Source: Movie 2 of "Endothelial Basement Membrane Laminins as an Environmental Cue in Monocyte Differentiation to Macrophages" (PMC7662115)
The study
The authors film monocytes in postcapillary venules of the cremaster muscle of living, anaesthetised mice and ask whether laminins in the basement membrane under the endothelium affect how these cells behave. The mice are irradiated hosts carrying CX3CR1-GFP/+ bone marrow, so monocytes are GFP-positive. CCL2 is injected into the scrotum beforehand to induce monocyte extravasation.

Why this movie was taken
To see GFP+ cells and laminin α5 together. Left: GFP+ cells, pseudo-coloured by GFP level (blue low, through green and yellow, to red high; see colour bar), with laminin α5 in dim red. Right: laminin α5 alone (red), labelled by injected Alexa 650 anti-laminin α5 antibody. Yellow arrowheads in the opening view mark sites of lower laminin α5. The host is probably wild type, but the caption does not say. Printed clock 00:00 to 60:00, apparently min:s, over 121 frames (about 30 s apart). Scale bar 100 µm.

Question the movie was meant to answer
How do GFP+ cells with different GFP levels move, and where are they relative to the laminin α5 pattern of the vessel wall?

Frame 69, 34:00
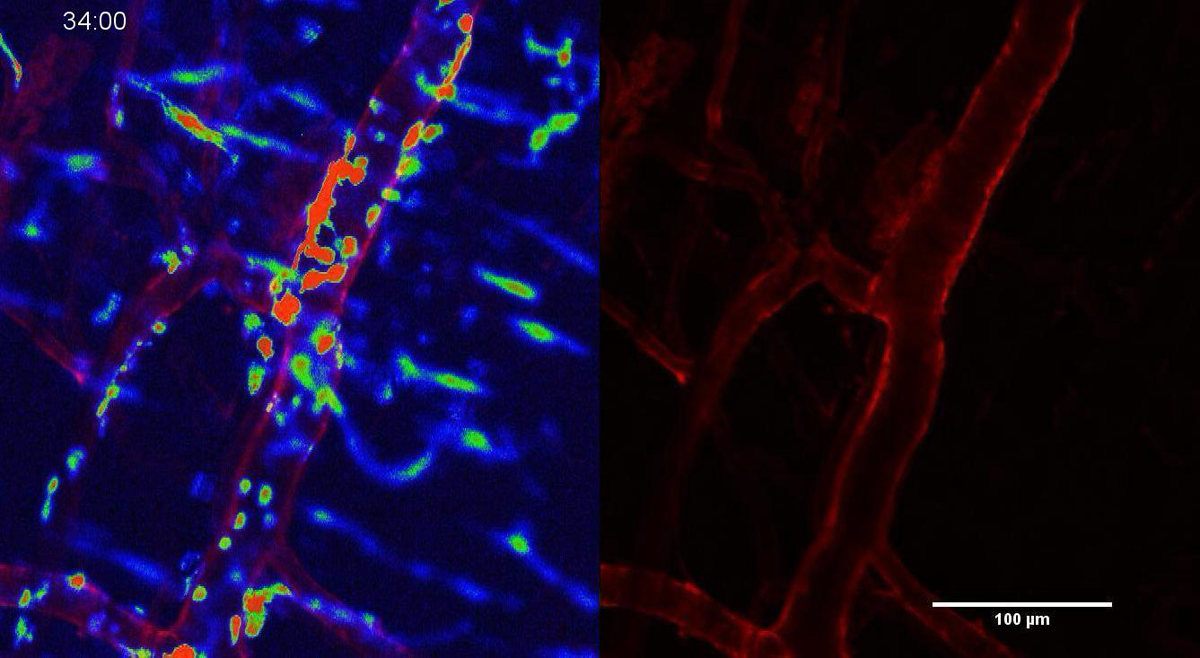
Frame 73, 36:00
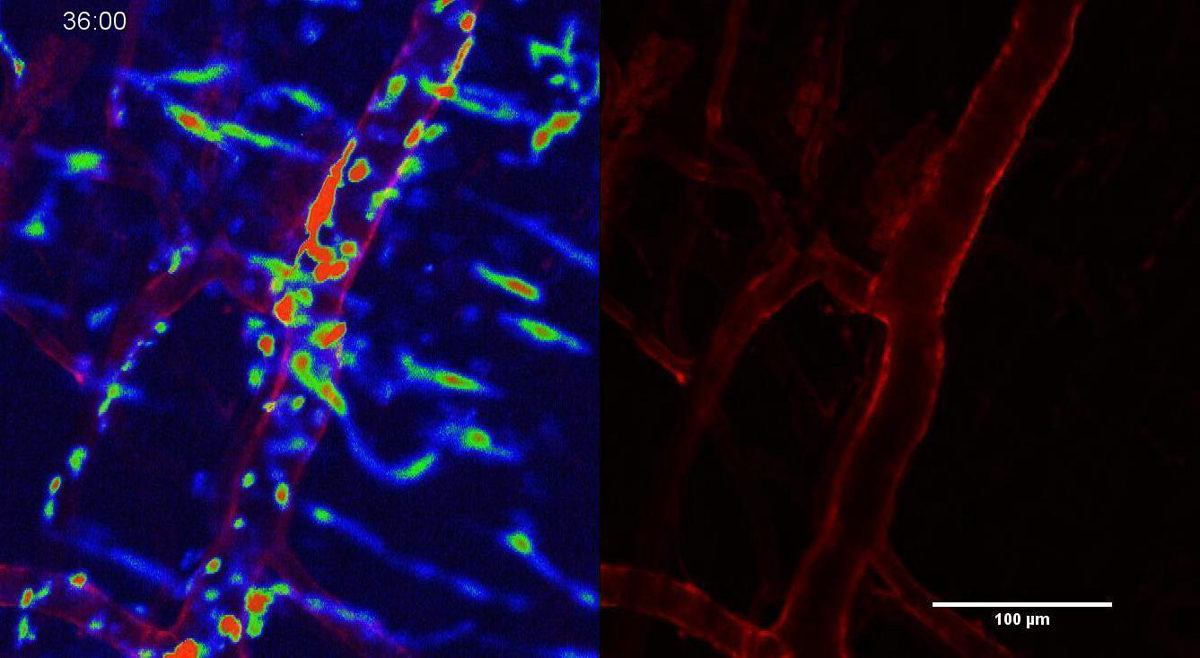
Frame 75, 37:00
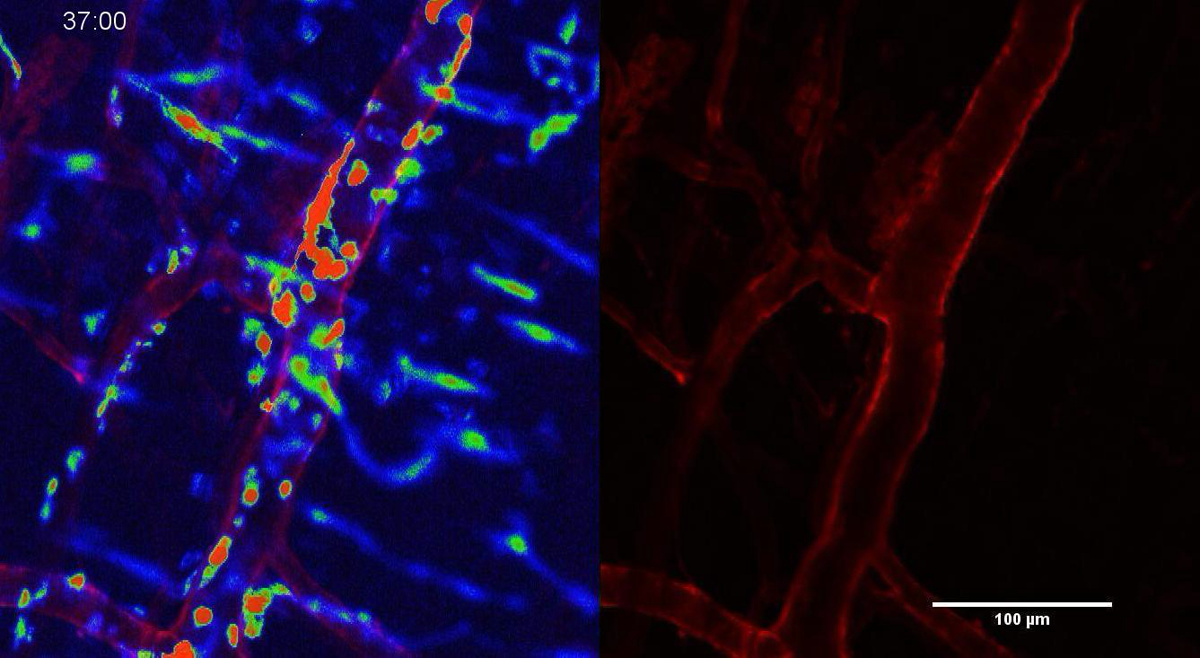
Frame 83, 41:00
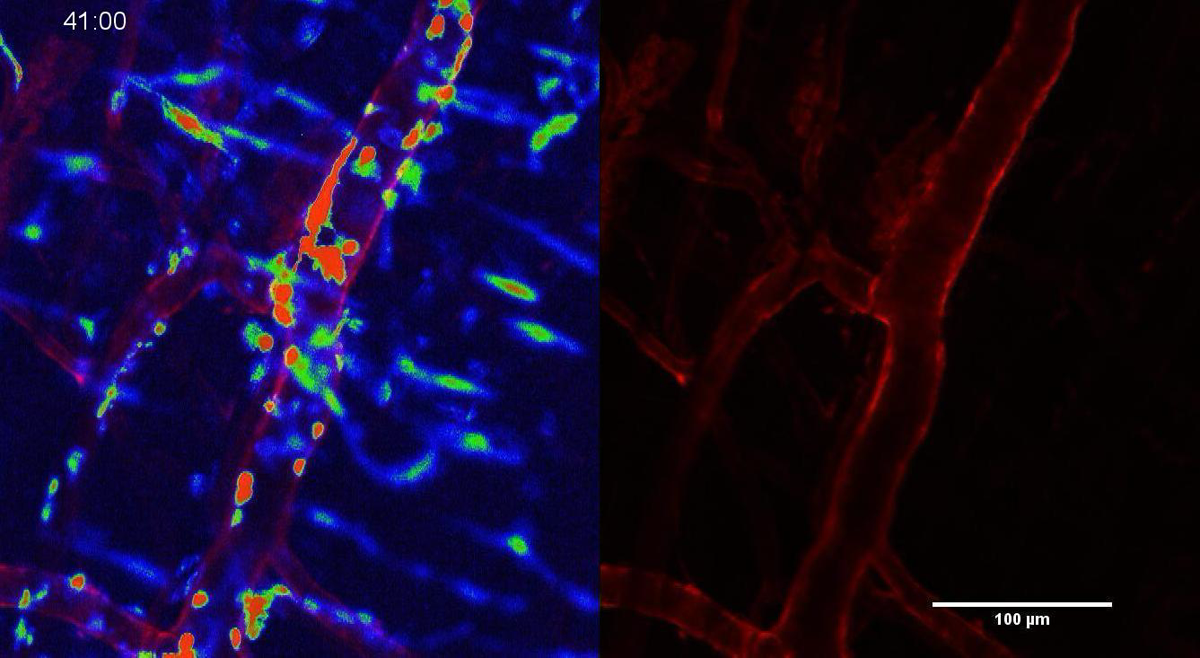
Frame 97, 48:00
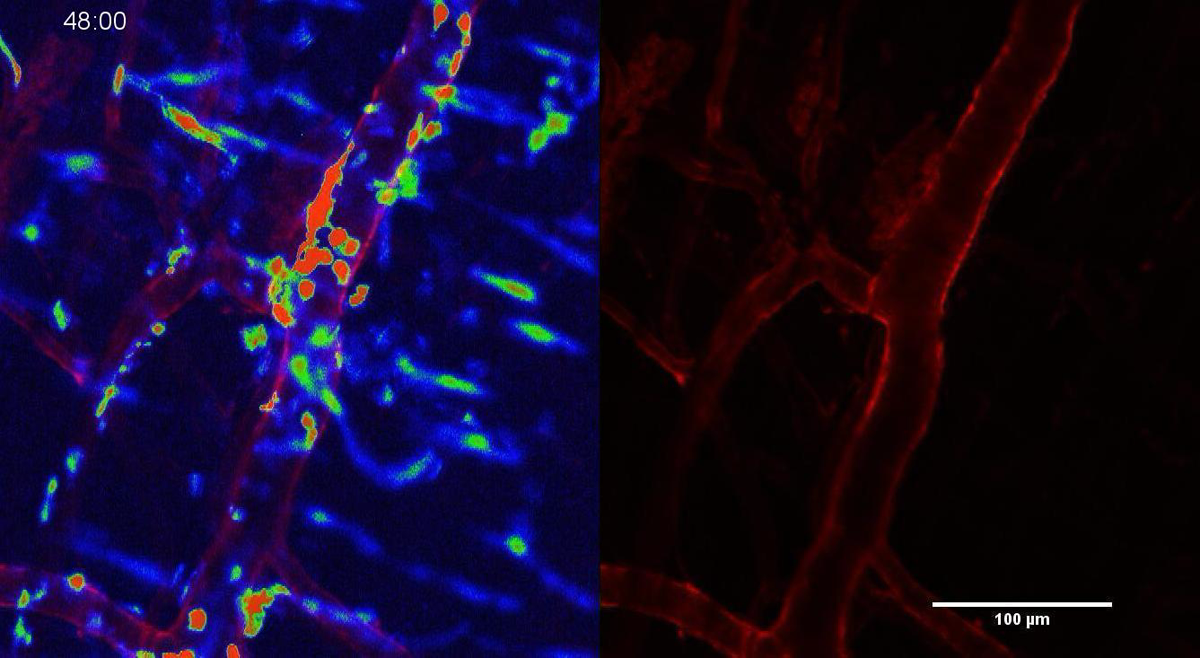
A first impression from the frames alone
A small GFP-high body stays lodged on the laminin α5 line for about 27 minutes. Frames: a speck appears on the α5 line from about 33:00 with no obvious luminal cell leading to it. It enlarges, rounds up between 49:00 and 52:00, then stretches along the line to 60:00, never clearly in or out. The clear exit opposite took only minutes from thread to external bead. Known: leukocytes can linger between endothelium and pericytes before breaching the basement membrane. Inference: this is either a cell held within the wall and moving along it, or a fragment or tail left by an earlier emigrant. The site still reads α5-strong in projection, so delay by intact matrix is a testable idea.

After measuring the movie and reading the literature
A white blood cell stalls halfway through wall
In one movie, one small fluorescent body, probably part of a monocyte, comes from the blood side into the wall of a small vein at a spot another cell had just used, stays there for at least 27 minutes, rounds up just outside for a few minutes, and flattens back along the wall.

What is missing comes first. There is no depth, nucleus or junction label, so this single body (1 of 1 movie able to show it) cannot be placed in a layer, and centroid movement does not exceed controls.

To leave a venule, a leukocyte passes the endothelium and then the basement membrane, and the second step is known to be slow. The first reader saw a GFP-bright body on the laminin α5 line for 27 minutes and asked whether it was a trapped cell or a leftover.

The body is real: on the line from 33:00 to the end, found again by a map of both walls, and not a colour overlay.

Three details change. It has a luminal lead-in: a dim peak in 13 of 13 frames from 27:30 to 33:30, moving from 2-3 µm inside the line onto it. At 49:00-51:30 it is a compact head mostly outside, with a nub on the blood side, then it spreads back to 19 µm along the wall. And the same point had just been crossed slowly: an earlier cell's luminal part shrank over 14 minutes while its outer part grew, and a thread stayed until about 23:00.

The shape cycle is the strongest evidence of activity: aspect ratio 2.7, 1.2, 3.8, while 4 control bodies change far less. Against it, one control dips slightly and detrended sharpness correlates weakly.

The best reading, about 60%, is part of a probable monocyte in an unfinished crossing at a reused exit point. A fragment is the main rival, at 20%; a dim speck on the opposite wall does persist after a cell passes. A focus effect or macrophage process remains possible in widefield imaging.

Delay by intact matrix is not supported. α5 here is 1.06-1.13 times the median throughout, also while the earlier cell crossed, and about half that downstream near an authors' arrowhead. One site cannot test cause.

The source paper says myeloid cells linger beneath endothelium, but its cremaster figures (1, 2, S1, S2) and Movie 2 legend do not show this cell or any dwell time. Neutrophils embedded over 20 minutes and sharing an exit are published in this muscle, as is delayed tail release. What remains is one probable monocyte example with a possible retreat. Movie 1 lacks the labels to test it.

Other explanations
(a) Fragment or tail left by an earlier emigrant, about 20%. For: same site, speck-like start; a dim speck on the opposite wall persists about 12 min (frames 24-48) after a bright cell passed. Against: almost no warm signal at frames 55-67, then growth and reshaping.
(b) Perivascular macrophage process or a cell drifting through focus, about 15%. For: single widefield projection, weak focus correlation, slow sharpness loss. Against: luminal forerunner in 13 of 13 frames; other bodies do not reshape alike.
(c) Two overlapping objects, about 5%. For: magenta gap between head and nub at frames 99-104. Against: joined before and after.
(d) Overlay, drift or splice artefact, under 2%.

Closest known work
Nearest, opened in passages: PMC6456621, two-photon and EM of mouse cremaster: neutrophils embedded at the basement membrane over 20 min, several leaving by one hotspot. Same: tissue, timescale, reuse of a site. Differs: neutrophils, no α5 map in the passages read. Left as new: one probable monocyte example, with an outward rounding and return, beside a step in α5.
PMC10431918 (opened in passages): delayed uropod detachment and elongation at the basement membrane, neutrophils.
PMC7662115 (source, opened): general statement of long stays only.
PMC3448630 (abstract only): neutrophils use low-matrix regions and pericyte gaps.
PMC4504024 (abstract only): neutrophil return into the lumen; not seen here.
Voisin 2009 (monocytes and basement membrane) and the source's ref 8 were not found by search and are unchecked; they could remove what is left as new.

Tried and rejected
Overlay, drift and repeated frames as the cause (rejected). Opening of an α5 gap (none seen at this resolution). Outward movement from centroid alone (rejected). Focus as the full cause of the shape cycle (raw correlation absent, detrended weak; not fully excluded). The stay as unique to this site (rejected: several wall stretches are occupied 20-60 min, some by clusters or perivascular cells). Full inversion of the colour scale to GFP was not done, because the body reaches the red end and laminin is overlaid.

